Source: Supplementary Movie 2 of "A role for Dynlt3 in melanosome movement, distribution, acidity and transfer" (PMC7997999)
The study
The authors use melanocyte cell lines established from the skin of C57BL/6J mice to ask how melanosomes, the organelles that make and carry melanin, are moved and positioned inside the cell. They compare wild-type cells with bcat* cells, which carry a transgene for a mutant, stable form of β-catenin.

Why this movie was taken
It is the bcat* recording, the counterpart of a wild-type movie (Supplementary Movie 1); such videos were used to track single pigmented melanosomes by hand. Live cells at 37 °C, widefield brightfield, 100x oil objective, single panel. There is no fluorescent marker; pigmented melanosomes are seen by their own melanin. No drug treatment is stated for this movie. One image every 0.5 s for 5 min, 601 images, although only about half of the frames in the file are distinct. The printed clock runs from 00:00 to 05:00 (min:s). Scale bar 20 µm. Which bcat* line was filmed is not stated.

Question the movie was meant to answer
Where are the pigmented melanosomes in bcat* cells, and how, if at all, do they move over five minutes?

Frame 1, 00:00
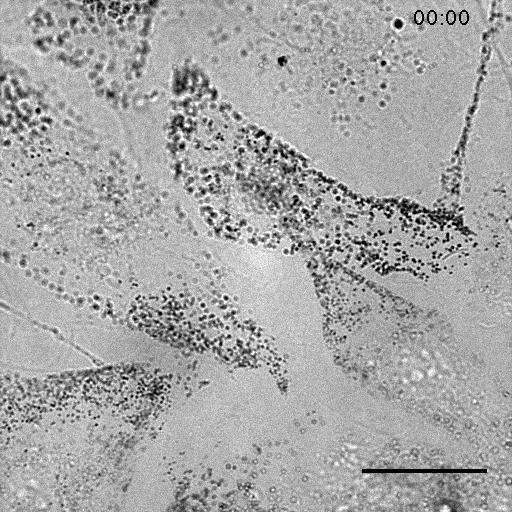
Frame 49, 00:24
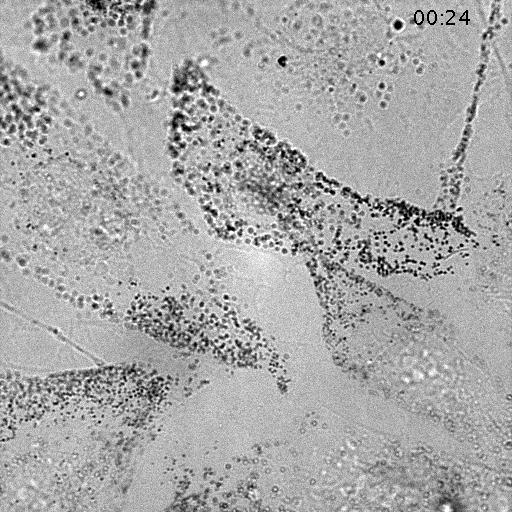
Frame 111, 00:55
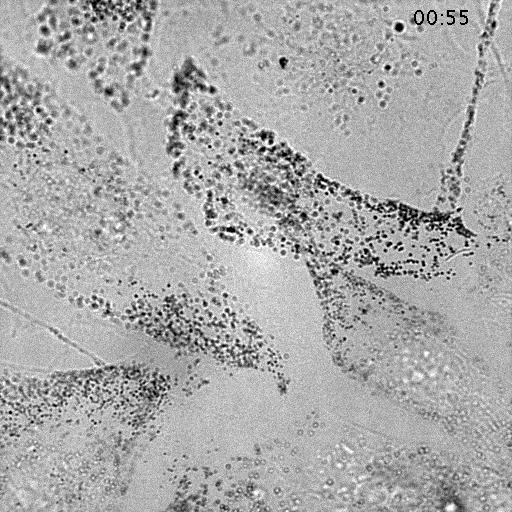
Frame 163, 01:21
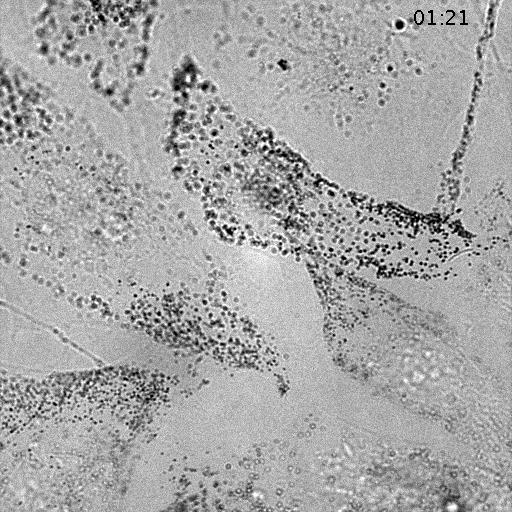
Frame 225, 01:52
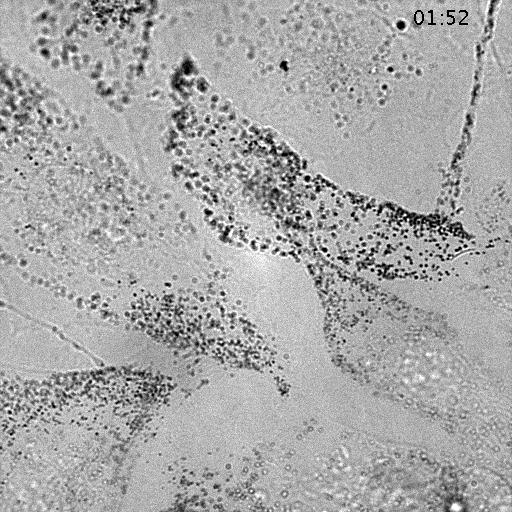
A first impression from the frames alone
The cell margin retreats and straightens while the contacting dendrite's melanosomes slide the same way. Seen: the margin beside the dendrite moves steadily inward by almost 3 µm in five minutes (about 0.6 µm/min), keeping its melanosomes, while dendrite melanosomes slide about 3 µm in the same direction. The bumpy margin also becomes a smoother, straighter line between the nuclear region and the tip, clearest after about 04:00. Inference: a pushing dendrite should make a local notch, so straightening of the whole edge favours a tensed actomyosin cable or general edge retraction that pulls the attached dendrite along. Melanosome position here would then be set partly by cell-edge mechanics rather than by transport along tracks, which matters for hand tracking of single melanosomes. A matched advance of an almost invisible thin lamella from the upper neighbour is a third possibility.

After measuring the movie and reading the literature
Retreating cell edge lags where a dendrite touches
In one five-minute film of mouse pigment cells, one pigmented cell edge pulls back about 3 µm on both sides of a neighbour's touching dendrite but lags where they meet, and the dendrite's still end shows that the edge is not at first towing the pigment sliding further up the dendrite.

What could not be tested comes first. There is one contact in one movie, no membrane or adhesion marker, and the comparison with other margins largely failed: 6 of 7 traces jumped between grains, and the one clean wild-type margin hardly moved. The claim about the contact therefore describes a single event without a known cause.

The first reader saw a cell margin retreat by almost 3 µm beside a touching dendrite, straighten, and carry the dendrite's melanosomes along. The retreat is real. Both flanks of the contact moved 3.0 µm by about 280 s, and the bright outline outside the left flank moved 3.2 µm with them. Drift accounts for at most about 0.5 µm. Part is translation, because the taper's lower margin and two neighbouring cells move the same way by 0.8-1.6 µm. Straightening is partly right and came mostly before 200 s.

Where the dendrite meets it, the edge lagged: 0.41 µm against 1.31 and 1.43 µm on the flanks between 20 and 160 s. Of 26 overlapping windows along this margin the largest lag is there, and five edge settings agree. An outward bump grew and later partly relaxed. A pushing dendrite should have made an inward notch; none appeared.

The dendrite is not simply towed. Its shaft melanosomes slid 1.77 µm in the first 160 s while the end lying between shaft and margin moved 0.25 µm; an imposed shift was recovered there, within 0.33 µm. The foot, nearest the margin, did move about 0.9 µm, so some coupling at the foot remains possible.

Several measurements speak against giving the contact a special role. Other stretches of the same margin were also slow (0.59-0.66 µm), as was the tip (0.40 µm). The tip sped up at 195 s much as the contact did at 175 s and the dendrite's end at 155 s. Grains gathering at the contact could imitate a lag, and the bright outline is too faint there to decide. Uneven retraction around several hold-points explains all this without the dendrite; the contact as hold-point stays open at about one in three.

Edges spanning hold-points are known in labelled cells (PMC8391736). What remains new is one unexplained event. The source paper's tracking text, Figs 1, 5 and 6 and Supplementary Figs 6 and 7 do not show edge movement. As a caution only, a 2-3 µm edge shift is as large as its mean bcat* Euclidean displacement; whether any tracks came from such edges is unknown. A membrane label with an adhesion marker, and cutting the dendrite, would decide the cause.

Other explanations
1. Edge pulls the attached dendrite (first reader). For: same direction; flanks and shaft have similar totals; the foot moved about 0.9 µm in 0-160 s; end and contact move together late. Against: the end moved 0.25 µm while the shaft moved 1.77 µm. About 10% for the shaft early, about 40% for end and foot late.
2. Dendrite pushes. Against: contact lags, bulges outward, no notch. About 5%.
3. Stage drift. Against: elsewhere at most about 0.5 µm, unequal motion of nearby points. Below 3% as the whole cause.
4. Translation of a cell group. For: lower margin and two neighbours move the same way by 0.8-1.6 µm. About 50% as a contributor; does not give the local lag.
5. Pigment redistribution. For: the marker is pigment, dim foot grains overlap the contact, the bright outline there is unusable. Against: the outline moves 3.2 µm on the left flank; three threshold levels agree. About 10% for the flank retreat, about 40% for the lag and bump.
6. Uneven retraction unrelated to the dendrite, held at substrate adhesions. For: tip and x=330-385 are slow too, and the tip bends at 195 s. About 35% for the lag.
7. Advance of an unpigmented lamella from the upper neighbour. Not resolved, not excluded. About 10%.

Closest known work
PMC8391736 (opened by passages, nearest): U2OS cells on structured substrates have inward-curved peripheral arcs between adhesion sites, set by myosin II line tension against surface tension. Same: an edge spanning hold-points. Different: substrate micropatterns, labelled actin and myosin, no dendrite contact, no melanosomes. Left as new: only one described event of a melanocyte edge lagging at another melanocyte's dendrite, cause unknown.
PMC3425493 (opened by passages): melanocyte process touches a keratinocyte, transfers melanosomes and retracts over hours; no host margin retraction.
PMC7997999 (source, opened by passages): same movie, melanosome tracks only.
PMC13015778, PMC2684528, PMC4714978 (abstracts only): organelles co-migrating with microtubules; edge shrinkage with poor adhesion; contractile arcs.

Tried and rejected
Dust rings as drift marks: in the camera path. Median tile displacement as drift: mixes cell motion with dust. First dendrite kymograph: axis pulled by the clock; redone. First edge detector: jumps at the dark spot; replaced by half-level edges, with noisy columns near x=417-420 and 445-453. Control margins: 6 of 7 traces jump, so no null distribution was obtained. Bright outline at the contact: too faint. An opening pigment gap at the dendrite foot was not pursued because grains refill it. Velocity correlation not tested: one event.

